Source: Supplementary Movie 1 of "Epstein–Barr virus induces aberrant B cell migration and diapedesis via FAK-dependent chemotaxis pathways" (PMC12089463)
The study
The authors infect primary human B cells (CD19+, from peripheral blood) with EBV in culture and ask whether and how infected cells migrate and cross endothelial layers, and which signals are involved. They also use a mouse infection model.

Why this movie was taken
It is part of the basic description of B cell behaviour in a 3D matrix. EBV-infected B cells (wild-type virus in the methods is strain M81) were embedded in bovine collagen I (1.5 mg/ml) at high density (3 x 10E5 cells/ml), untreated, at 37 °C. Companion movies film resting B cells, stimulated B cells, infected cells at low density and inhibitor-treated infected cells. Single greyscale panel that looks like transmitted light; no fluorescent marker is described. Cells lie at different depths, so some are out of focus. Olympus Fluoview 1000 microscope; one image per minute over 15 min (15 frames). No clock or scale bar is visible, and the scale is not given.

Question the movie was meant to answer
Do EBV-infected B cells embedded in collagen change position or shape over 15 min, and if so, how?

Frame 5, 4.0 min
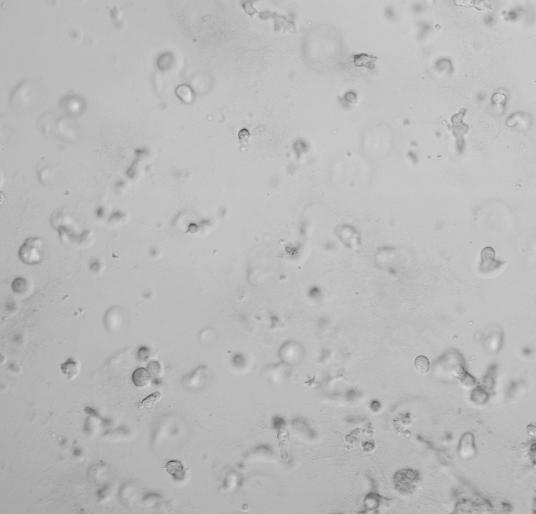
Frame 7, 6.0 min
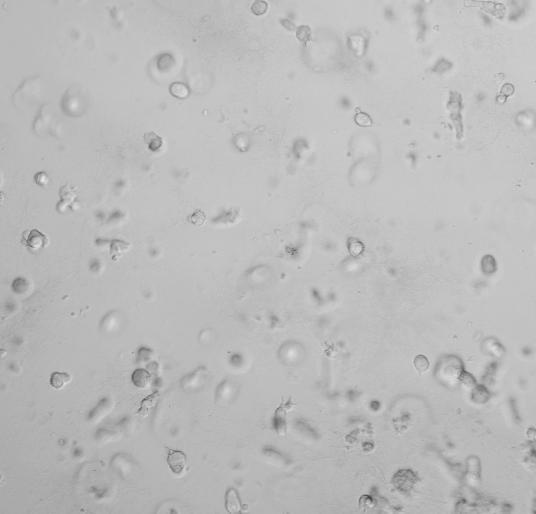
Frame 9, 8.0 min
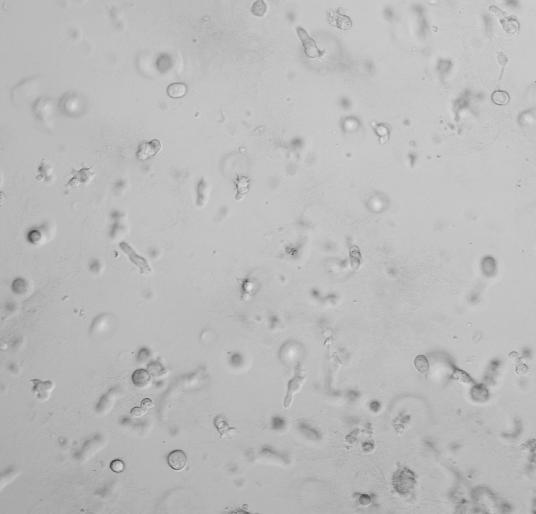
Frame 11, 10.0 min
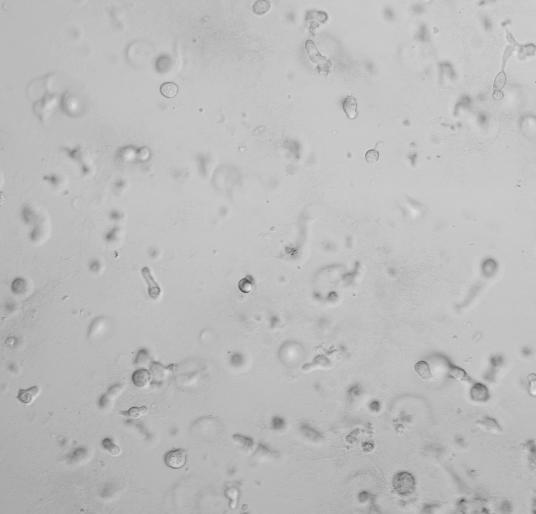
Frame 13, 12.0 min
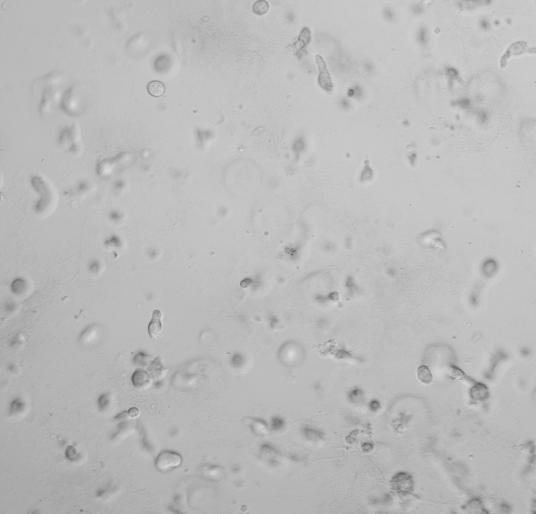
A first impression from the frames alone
Very long, thin L-shaped strand links a spiky head to a distant blurred body. From 5 to 8 min a spiky, branched tip sits at the end of a thin straight line several cell diameters long. The line appears to bend sharply near blurred bodies at its base. By 9-10 min the strand has largely faded and an irregular lobed mass lies near the tip. The notes do not describe it. It could be an extreme leading process later filled by the cell's bulk, a retraction fibre, a tube between cells, or a cell running along a collagen bundle or a crack in the gel. If it is one cell, the reach rivals or exceeds the upper-right example and suggests guidance by matrix structure.

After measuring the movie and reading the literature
Infected B cell sends out, then loses, long arm
In one event, an EBV-infected B cell that stayed almost in place pushed a bent, spiky-tipped arm about six small-cell diameters into collagen, and the arm then disappeared within about three minutes, most likely pulled back, without the body following it.

This is one event in one field. The strand is real, but proof that it belongs to one cell is missing: there is no membrane dye, nuclear label or z-stack, and the test that could have shown material passing between body and arm came out against it. Dark signal is not conserved, and body and arm signals fall together in frames 4-8. Focus or depth change must contribute.

The strand starts before 5 min. In the first two frames, in focus, a round cell carries a short stalk ending in a spiky head. The head then turns upward and advances while the body stays. By 7 min the projected path, through a bend of about 87 degrees, is about 82 px: 6.4 diameters of a small neighbour, or about four of the cell's own initial diameter (hand-read landmarks). It is a blurred tube rather than a hairline.

It is not a fixed fibre: the vertical part follows the tip and leaves no signal by 10 min. Nor does the body travel along it. The upper portion goes first, a base stub remains at 9 min, and nothing remains at 10 min. The body's dark area falls from 344 to 129 px and recovers to 249; one neighbour holds at 123-134 through frame 12. Yet 11 of 33 dark spots elsewhere change as much, so this is supporting evidence only. Retraction is the best reading, at about 0.62; a second cell in the vertical arm keeps about 0.23. The lobed mass at the old tip is mostly a tadpole-shaped cell crawling in over old debris.

Why the arm bent and withdrew is untested. A faint line returns along the horizontal path at 13-14 min, and Movie 2 has a hollow track that outlasts its cell, so matrix guidance is plausible. The neighbour's arrival may be coincidence.

No arm this long was seen in 5 other movies; a shorter stalk shortens back in one, with FAK inhibitor. These were judged by eye.

The paper shows lamellipodia, uropods, tracks and compact cells (Figs 1-3, Supp. Fig. 4); I found no aborted long arm, though Supp. Figs 1, 3 and 5 were not viewed. The nearest opened work, PMC7265309, shows dendritic cells retracting all but one protrusion at junctions; PMC5614560 links neutrophil-like pseudopods to turning. What is left is a new cell type and an unusually long, bent example of known leukocyte path-finding.

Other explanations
1. Two cells: a stalled cell with the horizontal stalk plus a thin second cell whose rear is the dark corner blob (335,394) and which moves up into the lobed mass; about 0.23. For: blob darkens in frames 4-9; the later mass holds two objects that separate by frame 15; dark signal is not conserved. Against: the base stub is last to go, whereas a leaving cell's rear should go first; it needs about 40 px in 1 min.
2. Arm moves out of focus rather than retracting, or overlap of objects at different depths; about 0.08. For: blurred mid-arm, non-conserved signal, early focus change. Against: link in focus in frames 1-2; ordered tip-to-base loss.
3. Retraction fibre, tube or track left behind; about 0.04. Against: lengthens at a spiky front while the body stays.
4. Static collagen fibre, crack or gel defect; about 0.03. Against: follows the tip and is gone by frame 11, unlike the lasting track in Movie 2.

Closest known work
Nearest opened: PMC7265309 (passages): dendritic cells insert protrusions into several paths and retract all but one; nocodazole impairs retraction. Same: exploratory protrusions withdrawn. Differs: dendritic cells in a chemokine gradient advance along one retained protrusion; here the body had not advanced.
PMC5614560 (passages): HL-60 neutrophil-like pseudopods in collagen are lamellar sheets and rosettes of about 60 s lifetime (figure given for uniform chemoattractant), linked to turning. Same: complex, possibly rosette-like fronts. Differs: short and brief, other cell type.
Not opened, search abstracts only: PMC12307229, PMC4848558.
What is left as new: only the cell type (EBV-infected B cell) and the length and single sharp bend of one event. Searches gave no direct match, which is weak evidence of absence.

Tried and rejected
Random-window line test: not discriminating. Conservation of dark signal between body and arm: failed. Body darkness change as unique evidence: weakened, 11 of 33 dark spots vary as much. 'Arm later filled by the cell bulk': not supported, as the mass at the tip is mostly the incoming tadpole cell. Static fibre: rejected for the vertical arm. First measurement script gave no output and was rerun. No micrometre scale was assumed.

